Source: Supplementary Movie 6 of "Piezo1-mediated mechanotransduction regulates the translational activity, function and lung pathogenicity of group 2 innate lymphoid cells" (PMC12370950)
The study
The authors culture ILC2s, a type of lung-resident immune cell, and test whether they sense mechanical cues through Piezo1 and what this does to their function. Yoda1 is a chemical agonist of Piezo1, used to activate the channel without mechanical force.

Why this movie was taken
It is one of a dose series (0, 1, 5 and 25 µM Yoda1); this is the 25 µM dose, as the label in the frame says. The cells, apparently cultured mouse lung ILC2s without genetic change, sit on a poly-L-lysine-coated chamber and are loaded with CAL-520 AM, a dye that is brighter when intracellular calcium is higher. Single confocal view, 488 nm excitation, shown in false colour: purple/blue is low signal, red is high (colour bar 0 to 4095). About 1 frame per second according to the methods, 121 frames; no clock is printed, and the moment of Yoda1 addition is not marked. Scale bar 100 µm.

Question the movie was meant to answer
Does the calcium signal in ILC2s change with 25 µM Yoda1, and if so when, how strongly and in how many cells?

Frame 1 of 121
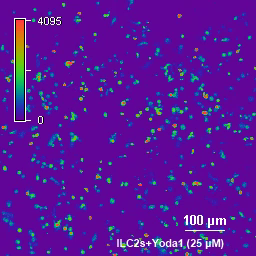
These ILC2s are small, round, lymphocyte-like cells that rest on poly-L-lysine singly and in small clumps. In the lung, ILC2s respond to alarmins such as IL-33 by releasing type 2 cytokines, and calcium entry helps drive that output through NFAT. A resting lymphocyte keeps cytosolic calcium near 100 nM, against over a millimolar outside, by pumping it out and into the ER. Opening a calcium-permeable channel such as Piezo1 therefore lets calcium rush in. Membrane tension normally opens Piezo1; Yoda1 favours its open state without applied force, so the experiment asks whether these cells carry enough working channel to raise their calcium.

At this point the population is uneven: most cells give a low to middle CAL-520 signal, while a scattered minority already sit near the top of the scale. That looks like a mostly resting culture, though the frame cannot show whether Yoda1 is already present. The brightest cells may have high calcium from spontaneous activity, adhesion stress or damage, but CAL-520 is read at a single wavelength, so heavier dye loading or overlapping cells in clumps could look the same. Each cell's change from its own starting level will therefore be more telling than its brightness now, and cells already near saturation can reveal little further rise.

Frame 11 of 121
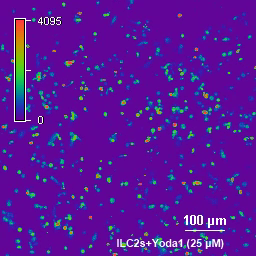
Over these first ten seconds or so, the ILC2s hold their calcium nearly steady. Most cells keep the low to middle CAL-520 signal they started with, and no group of neighbours rises together. Either Yoda1 has not reached the cells yet, or any Piezo1 opening is still too weak for pumps and buffers to be overwhelmed; without a marked addition time, the frames cannot separate these.

The bright minority is mostly the same cells as before. A brief spontaneous calcium spike in a lymphocyte would often have begun to fade by now, so their steadiness makes lasting high calcium, damage or heavy dye loading somewhat more likely, though slow, sustained signals remain possible. A few small cells or fragments brighten, dim or move by the end, but the whole field also shifts very slightly, so small changes in focus or position could explain these. This stretch serves as a working baseline for each cell.

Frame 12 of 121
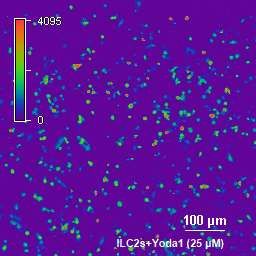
The ILC2s have been physically jolted, but their calcium has not yet answered. Within about one second nearly the whole population shifts together by about 20 µm, roughly two cell diameters, keeping its arrangement, which means the dish or stage moved; cells crawl far too slowly for this. A few loosely held cells and small clumps move differently from their neighbours, and one clump stretches out, so fluid was probably stirred as well. Pipetting in Yoda1 would do both, making this a likely but unconfirmed addition time.

Matched cell for cell after the shift, most ILC2s keep their low to middle CAL-520 signal. The few apparently new bright spots look mainly like displaced cells or small focus changes. Yoda1 must still mix and enter the membrane to act on Piezo1, so a short delay would be expected. Flow can itself open Piezo1, so an early rise could in principle combine drug and shear. The 0 µM movie of this series argues against shear alone: its loose cells are stirred at about the same time, and the population signal stays within about 3% of its start.

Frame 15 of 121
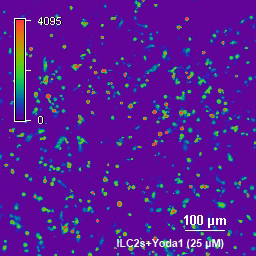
A subset of the ILC2s, roughly a quarter to a third, now begins a real calcium rise, one to three seconds after the jolt. Single cells that stay in place climb from a middle CAL-520 signal to near the top of the scale within two or three frames, while close neighbours hold their level, which a focus change would not easily produce. The cells start at different moments: some are already rising one second after the jolt, others only by the last frame. They are scattered rather than spreading as a wave, so each cell probably responds on its own.

This timing fits Yoda1 reaching the membrane and opening Piezo1, with calcium entering faster than pumps can remove it. Uneven mixing, channel number or pump strength could explain the staggered starts. Stirring without drug raises no such response in the 0 µM movie, so shear alone is an unlikely cause, although Yoda1 also makes Piezo1 easier to open by force [PMC4456433] and the two could add together. Most cells have not clearly responded yet, and a few new bright spots may be cells that drifted in.

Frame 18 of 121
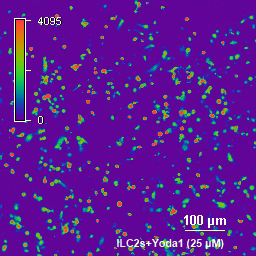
More ILC2s are now joining the calcium rise, about six seconds after the jolt, so that about half of the population has begun to respond. Many stationary single cells and parts of clumps climb from a low or middle CAL-520 signal toward the top of the scale, some within one to two seconds and others stepwise over all three. The newcomers are scattered, and nearby cells such as some isolated round ones barely change, which still argues for cell-by-cell responses rather than a relayed wave.

Most cells that rose earlier remain high, with little sign of recovery yet. In other work, force-opened Piezo1 inactivates within tens of milliseconds, while Yoda1 slows that inactivation [PMC4456433]; prolonged entry through the channel would fit, perhaps helped by ER release or store-operated entry. Saturation hides how high the strongest responders go. A few loose cells are still drifting, so some appearances are arrivals.

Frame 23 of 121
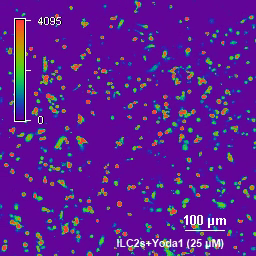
The calcium rise keeps recruiting ILC2s and is deepening in cells already responding, about eleven seconds after the jolt. Roughly two thirds of the cells have now begun to rise, and the area at the top of the CAL-520 scale almost doubles over these five seconds. Several large, elongated bodies, probably tight clumps or spread cells, climb gradually instead of jumping. Such a ramp suggests that entry exceeds removal by only a modest margin, or that a clump's members start at different moments; rising Yoda1 in the membrane could produce either.

Most earlier responders stay high, so pumps have not yet restored resting calcium in the population. This persistence favours continuing entry over one brief store release, though store-operated entry could help sustain it. Some cells, including an isolated round one, still hold a middle signal, perhaps because they have little working Piezo1 or strong calcium removal. Loose cells still drift and one bright clump turns, so some apparent changes there are movement.

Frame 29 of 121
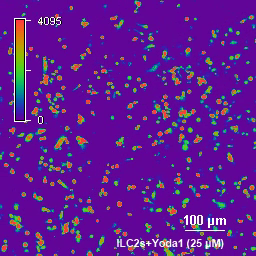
The ILC2s now pass from recruitment into a phase in which cells already responding fill up, about seventeen seconds after the jolt. Few new cells start to rise over these six seconds, but many that had started reach the top of the CAL-520 scale, and the saturated area grows by about half. The large elongated bodies gain signal steadily, one going from mostly middle to near the top along much of its length. Their continued ramp suggests that calcium entry still outpaces removal there, probably through Yoda1-held Piezo1, although saturation would hide both further rises and small declines in the strongest cells.

Most earlier responders remain high without clear recovery, so this is not a brief spike. An isolated round cell still holds its middle signal beside bright neighbours, which supports real differences in channel number, calcium removal or cell health.

Loose cells are still moving: a round cell leaves the elongated body it lay against, and a bright clump comes apart. Some new spots are therefore drifting cells, but the response in stationary cells continues regardless.

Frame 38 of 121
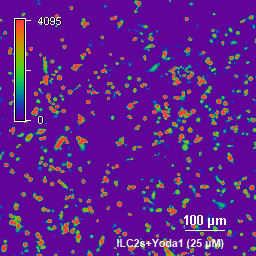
The ILC2s are holding a sustained calcium elevation, while a few late or slow responders still climb, about 26 seconds after the jolt. Few stationary cells jump abruptly now. Instead, a round cell among bright neighbours rises gradually from a middle CAL-520 signal to a higher one, a dim spindle-shaped cell gains modestly along its body, and the large elongated body approaches saturation over most of its length. Gradual gains in cells that stay in place fit calcium entry slightly exceeding removal, probably through Yoda1-held Piezo1; flat cells may also look dimmer simply because they are thin.

Most early responders remain near the top, with no population-wide recovery, so entry and removal may be approaching a new, higher balance, although saturation could conceal drift either way. At least one isolated round cell still keeps its middle signal, so the response is not universal. Drift now affects mainly a few loose cells and one turning clump, so continued strong shear looks less likely to sustain the whole response, but it is not excluded.

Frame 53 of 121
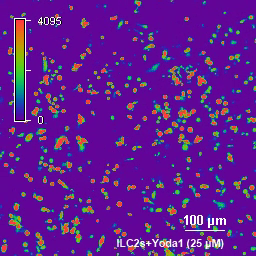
The ILC2 population keeps its calcium elevated about 41 seconds after the jolt, having reached its broad maximum some ten seconds earlier, but individual cells are starting to diverge around that plateau. Most strong responders still sit near the top of the CAL-520 scale, so calcium entry still roughly matches removal at a high level. A round cell in the bright central group climbs the last step to saturation, the slow late rise seen before.

A minority now loses signal, about as many as still gain: a few rounded cells that stay in place slip from high to middle over several frames while close neighbours hold. Bleaching would tend to dim neighbours alike, so partial recovery is plausible, with calcium-activated plasma-membrane pumps or mitochondria catching up, or fewer channels staying open. Small focus changes or dye leakage could look similar in single cells.

Other apparent losses are loose cells drifting off their clumps. The isolated round cell gains only slightly, by about a third over its earlier level, and then falls back, so it probably makes a weak, late response rather than none.

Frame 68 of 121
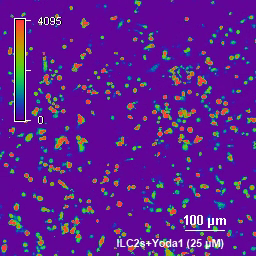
The ILC2s are moving from a plateau into a slow, partial decline about 56 seconds after the jolt, though many strong responders still sit near the top of the CAL-520 scale. The loss is gradual and scattered: parts of the bright central clump and several stationary round cells slip from high to middle, the large elongated body loses some of its saturated area, and the spindle-shaped cell fades. The population still keeps about 85% of its peak rise. Calcium removal probably now slightly exceeds entry in these cells, as calcium-activated pumps catch up or fewer Piezo1 channels stay open.

The isolated round cell and other weak cells also dim a little. Bleaching would dim them too, but the 0 µM movie holds its signal to within a few per cent over the same two minutes, so, if it was lit alike, bleaching and dye leakage add little and most of this loss is calcium leaving the cytosol. Saturation hides small losses in the brightest cells. Only a few loose cells still shift, yet much of the signal persists, so strong ongoing flow is an unlikely main support.

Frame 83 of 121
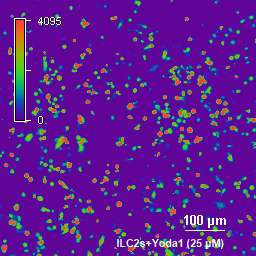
The ILC2s continue their slow, partial decline about 71 seconds after the jolt, without a second wave of responses; about 70% of the peak rise is left. The large elongated body shows it best: most of its length slips steadily from high to middle CAL-520 signal, while one arm stays near the top, which fits a clump whose members clear calcium at different rates. Several rounded cells in other clumps also lose part of their signal, yet many single cells remain saturated. No stationary cell clearly rises anew or shows repeated spikes, so cycles of store release and refilling are not evident.

Calcium removal probably still slightly exceeds entry, through stronger pumping or fewer open channels. Calcium-driven loss of the membrane lipid PIP2 is one possible brake, but reports conflict: losing PIP2 lowered Piezo1 activity in one expression system and raised it in brain capillary cells [PMC12772150]. The spindle-shaped cell and other dim, spread cells fade too. The spindle had itself brightened after the jolt, and the 0 µM cells show almost no dimming, so this too looks mainly like recovery rather than bleaching.

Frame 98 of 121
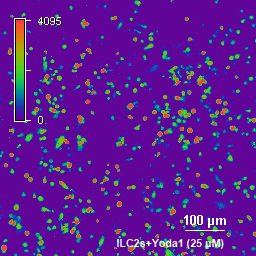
The ILC2s are still in the same slow decline about 86 seconds after the jolt, and the population has not returned to its starting calcium, keeping about 60% of its peak rise. The large elongated body loses more of its high CAL-520 signal, now keeping it mainly at one arm, and a compact clump below the bright central group loses part of its saturated area. Many single round cells stay at the top of the scale beside them. A few of these were bright from the start, so they are not all evidence for Yoda1.

The loss remains gradual, with no clear new rises or repeated spikes, so removal exceeds entry by only a small margin and the channel is probably still passing calcium. I see no stationary bright cell abruptly empty of dye, as membrane rupture from calcium overload would probably cause, but subtler damage cannot be excluded. In other lymphocytes, calcineurin needs a prolonged or repeated calcium rise to dephosphorylate NFAT [PMC7075805]; this plateau could serve that, but the movie does not test it.

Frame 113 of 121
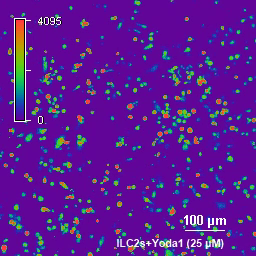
The ILC2s still hold about half of their calcium rise about 101 seconds after the jolt, but the slow decline now reaches some of the strongest cells. A large, isolated round cell in the lower centre slips from saturated to high CAL-520 signal while staying in place, and several small cells and clump members lose their bright cores. Many others remain saturated, so entry probably still nearly balances removal. Dim spread cells fade slightly or have levelled off near their low starting signal, as expected if they are completing their recovery.

The decline is not universal. An elongated cell in the lower left brightens steadily without moving, from middle to near the top over about ten seconds, the clearest late rise. Late Piezo1-driven entry or weakening calcium removal could explain it. One member of a clump in the upper right dips and then regains its earlier level, which rotation or a focus change within the clump could also produce. These scattered gains do not amount to a second population-wide wave.

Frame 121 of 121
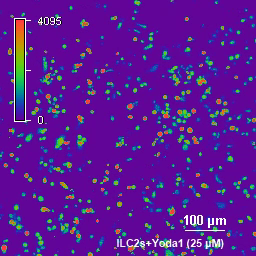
The ILC2s end the movie still in slow, partial decline, about 109 seconds after the jolt, with a little under half of their peak rise retained. The large isolated round cell in the lower centre fades further, and a small round cell above the bright central group slips from near the top of the CAL-520 scale to a middle-high signal. Many single cells remain saturated, the elongated cell in the lower left is still high, and the scattered late gains do not grow into a second wave. Removal exceeds entry only slightly.

Overall, about four fifths of the cells responded. Half of the responders had started within about six seconds of the probable Yoda1 addition, most within twenty, and many held a high signal for over a minute. That fits prolonged Piezo1 opening, but saturation limits the amplitude estimate, and a few cells were bright from the start. The 0 µM movie, also stirred, shows almost no such rise or decline, so handling and bleaching explain little; Piezo1 deletion or blockade is needed to assign the channel.

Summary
ILC2s keep cytosolic calcium low by pumping it out and into the ER, so an open calcium-permeable channel quickly raises it. For the first 10 s most cells held a low to middle CAL-520 signal, with a small bright minority. At about 11 s (frame 12) the field jumped about 20 µm and loose cells were stirred, probably by Yoda1 addition. Scattered cells rose within 1–3 s; half of the responders had started within about 6 s and over 90% by frame 29. The population signal peaked around frames 40–48, about 30 s after the jolt. The staggered starts, without a travelling wave, suggest that each cell responded largely on its own. From about 52 s a slow, uneven decline set in, leaving a little under half of the peak rise at 120 s: about a third of responders were back near their starting level, while others stayed saturated. Entry through Yoda1-held Piezo1, later partly outpaced by calcium removal, would explain this sequence. The 0 µM movie barely dims, so bleaching adds little if it was lit alike.

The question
Yes, calcium clearly rises: compare frames 1, 15 and 38. The rise begins 1–3 s after the disturbance at frame 12, peaks broadly around frames 38–53, and partly declines by frames 83 and 121. About 80% of the 212 cells I could follow respond, against about 3% in the 0 µM movie by the same measure. Mean signal per cell goes from about 0.3 to 0.67 of the scale and ends near 0.47; these are minimum rises because strong responders saturate. The 0 µM cells were also stirred and did not rise, so the response needs Yoda1, although force and drug may add. The other doses respond too: about 60% of cells at 1 µM, more slowly, and about 75% at 5 µM, with speed and peak similar to 25 µM. At 5 µM with BAPTA the signal stays flat, as expected if it reports calcium, though no addition jolt is visible there. The addition time is inferred, and attribution to Piezo1 still needs deletion or blockade.

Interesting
1. One faint, flat spread cell in the lower right rises and falls early. It brightens by frame 15, peaks near frame 18, is down to about two thirds by frame 38 while most cells are high, and comes near its starting level only after about frame 100. Bleaching alone cannot explain that rise and fall. It may be a different cell type, or a spread ILC2 with faster calcium removal. Confidence is moderate for the time course and low for the cause; identity staining after imaging would test it.

2. Recovery differs between cells and perhaps between doses. A round cell right of centre climbs after frame 15 and keeps a saturated core to the end, whereas an elongated cell at lower right peaks by frame 38 and falls to middle signal. Channel number or pump strength may differ. By the last frame the 25 µM cells keep about 44% of their peak rise and the 5 µM cells about 64%. Yoda1 also blocks the potassium channel Kv1.3 with an IC50 of 9 µM [PMC13688990]; if ILC2s rely on it, the higher dose would depolarise them and weaken calcium entry. Confidence is fairly high for the cell difference and low for the dose difference, which rests on one movie each; membrane-potential imaging or a Kv1.3 blocker at 5 µM would test it.

3. An isolated round cell near the centre hardly responds. It gains about a third late, around frames 42–50, then falls below its start. It may have few working Piezo1 channels or be unhealthy. Confidence is moderate; a final ionophore and viability dye would separate dye failure or death from channel shortage.

